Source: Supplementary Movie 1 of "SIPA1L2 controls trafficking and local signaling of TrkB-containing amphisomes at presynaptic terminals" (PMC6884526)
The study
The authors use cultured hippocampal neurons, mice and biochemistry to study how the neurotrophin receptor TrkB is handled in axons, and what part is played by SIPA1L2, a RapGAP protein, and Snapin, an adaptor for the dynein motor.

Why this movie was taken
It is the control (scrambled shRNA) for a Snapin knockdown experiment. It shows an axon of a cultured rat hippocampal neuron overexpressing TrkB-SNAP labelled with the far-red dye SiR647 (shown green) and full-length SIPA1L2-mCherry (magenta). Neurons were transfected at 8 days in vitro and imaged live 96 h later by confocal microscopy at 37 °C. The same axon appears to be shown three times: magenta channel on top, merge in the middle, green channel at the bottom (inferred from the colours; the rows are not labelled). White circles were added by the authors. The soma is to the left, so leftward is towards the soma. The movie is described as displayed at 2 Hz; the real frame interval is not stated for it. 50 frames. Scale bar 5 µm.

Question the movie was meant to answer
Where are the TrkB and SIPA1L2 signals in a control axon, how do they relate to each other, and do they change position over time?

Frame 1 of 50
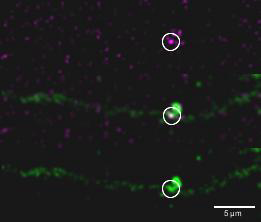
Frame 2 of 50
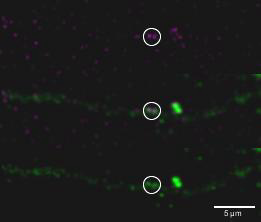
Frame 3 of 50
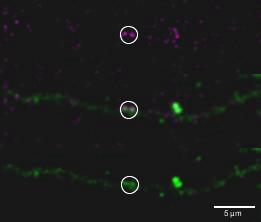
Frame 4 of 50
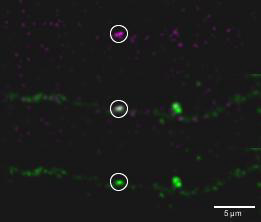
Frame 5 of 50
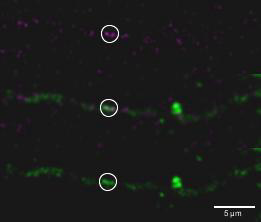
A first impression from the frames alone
Two different carriers occupy almost the same spot beside the parked TrkB compartment. Seen: in frame 1 the first TrkB/SIPA1L2 carrier sits at the shaft-side edge of the bright compartment. In frames 37-38 the second carrier halts with its centre within a few tenths of a micrometre of that place, and it leaves only by frame 41. Neither fuses lastingly. Known: presynaptic boutons can hold up axonal organelles through local signalling, track changes or tethers. Inference: the compartment may mark a bouton where TrkB/SIPA1L2 carriers stop and perhaps signal before travelling on, so travel to the soma would be a series of local visits. How long the first carrier had been there is unknown, and two carriers at one site could be chance.

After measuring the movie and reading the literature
Two carriers pass one spot; one pauses
Two receptor-carrying vesicles are seen in turn at the same place on one nerve fibre, but only one of the two is shown stopping there, both stop at least as long elsewhere, and the idea that such carriers pause and signal at synaptic swellings is already the main result of the source paper.

The decisive tests for the proposed meaning cannot be run here: there is no presynaptic marker, no signalling reporter and no known frame interval. The one that can be run, excess dwell at the compartment, came out negative.

The first reader saw two TrkB/SIPA1L2 carriers at nearly the same place beside a parked bright TrkB compartment and suggested a bouton where carriers stop and signal.

The positions are right for 2 of 2 tracked carriers, in one axon. Carrier 1 in frame 1 and carrier 2 in frames 37-38 lie 0.27 µm apart, 1.1-1.4 µm from the compartment centre, well above background. A stop is shown for 1 of 2: carrier 2 stays within 0.5 µm for frames 37-40. Carrier 1 is there for one frame and then makes its fastest steps, 2.4 and 2.7 µm per frame, so it may have been leaving or passing.

The site does not stand out. Carrier 2 spends 6 of 33 frames within 1.5 µm of the compartment, against 5.4 at a random point (P = 0.43). The two carriers make five other stops of 5-7 frames. The longest, at x≈144, has no TrkB excess; two of carrier 1's stops lie in a diffusely brighter stretch, so a weak link between TrkB enrichment and stopping is not excluded. In favour of the finding, agreement to 0.27 µm would arise by chance in 8% (this stop) to 19% (any stop) of cases, but the place was picked after looking.

Frame 50 appears out of order: carriers are back at the left edge and at the spot, and the place carrier 2 held in frame 49 is empty. I infer that it belongs between frames 36 and 37; background correlation cannot confirm that exact place. It should not be read as a return visit. Movie 2 cannot test repetition.

The wider idea is the source paper's conclusion: SIPA1L2/LC3b carriers stop mainly at labelled boutons (Fig. 5), stay longer after chemical LTP (Fig. 6) and trigger an ERK-sensor response where they visit (Fig. 8). Its peer review file reports that peroxisomes and recycling endosomes stop mostly elsewhere. NPY-tagged organelles also pause at synapses in vivo (PMC9718525). This compartment is not singled out in the passages and figures I saw.

Seen: two positions, one stop, several other stops. Untested: the cause of the stop, the identity of the compartment, any signalling. Verdict: an ordinary pause on a shared path (about 60%), with a bouton visit as main rival (about 30%). Low interest.

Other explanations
1. The spot is a presynaptic bouton and the carrier(s) stop for that reason. For: Fig. 5a,b,h, stops mostly at Synaptotagmin-1-labelled boutons (66 stops, 13 axons). Against: no presynaptic marker in this movie, carrier 1's stop unseen, equal or longer stops elsewhere (which may also be boutons). About 30%; cannot be tested here.
2. The compartment is an obstacle or tether. For: carrier 2 moves back and forth at frames 29-36 before reaching it. Against: carriers run about 1.1 µm to the side, carrier 2 rests on the somal side after passing, and no dwell excess. About 8%.
3. The same carrier seen twice through scrambled frames. For: frame 50 looks misplaced. Against: the two tracks are continuous and both present from frame 11. About 2%.

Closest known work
PMC6884526 (source, opened) is nearest: same carriers, stops at boutons shown with a live marker, with dwell times and ERK signalling. Left over: only that, in this axon, two carriers were seen at one spot beside a parked TrkB compartment.
PMC9718525 (opened, passages): NPY-tagged organelles in mouse cortex in vivo pause 50% more often than chance within 0.5 µm of synapsin-marked synapses; other cargo, but the same kind of test as the first reader proposes.
PMC7873188 (not opened, abstract): vesicle precursors pause at microtubule ends, another cause of fixed pause sites.

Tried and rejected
Scrambled order as the source of two carriers: rejected for frames 1-49, tracks continuous and overlapping. Exact placing of frame 50 by background correlation: too weak. Excess dwell at the compartment: tested, none found. Stage drift: excluded. Movie 2 as a test of the site: nothing comparable passes. One script failed on array shape, corrected in a check. In a check a printed label says 0.6 µm where the threshold used was 0.3 µm; it is replaced by the interval test of a check.

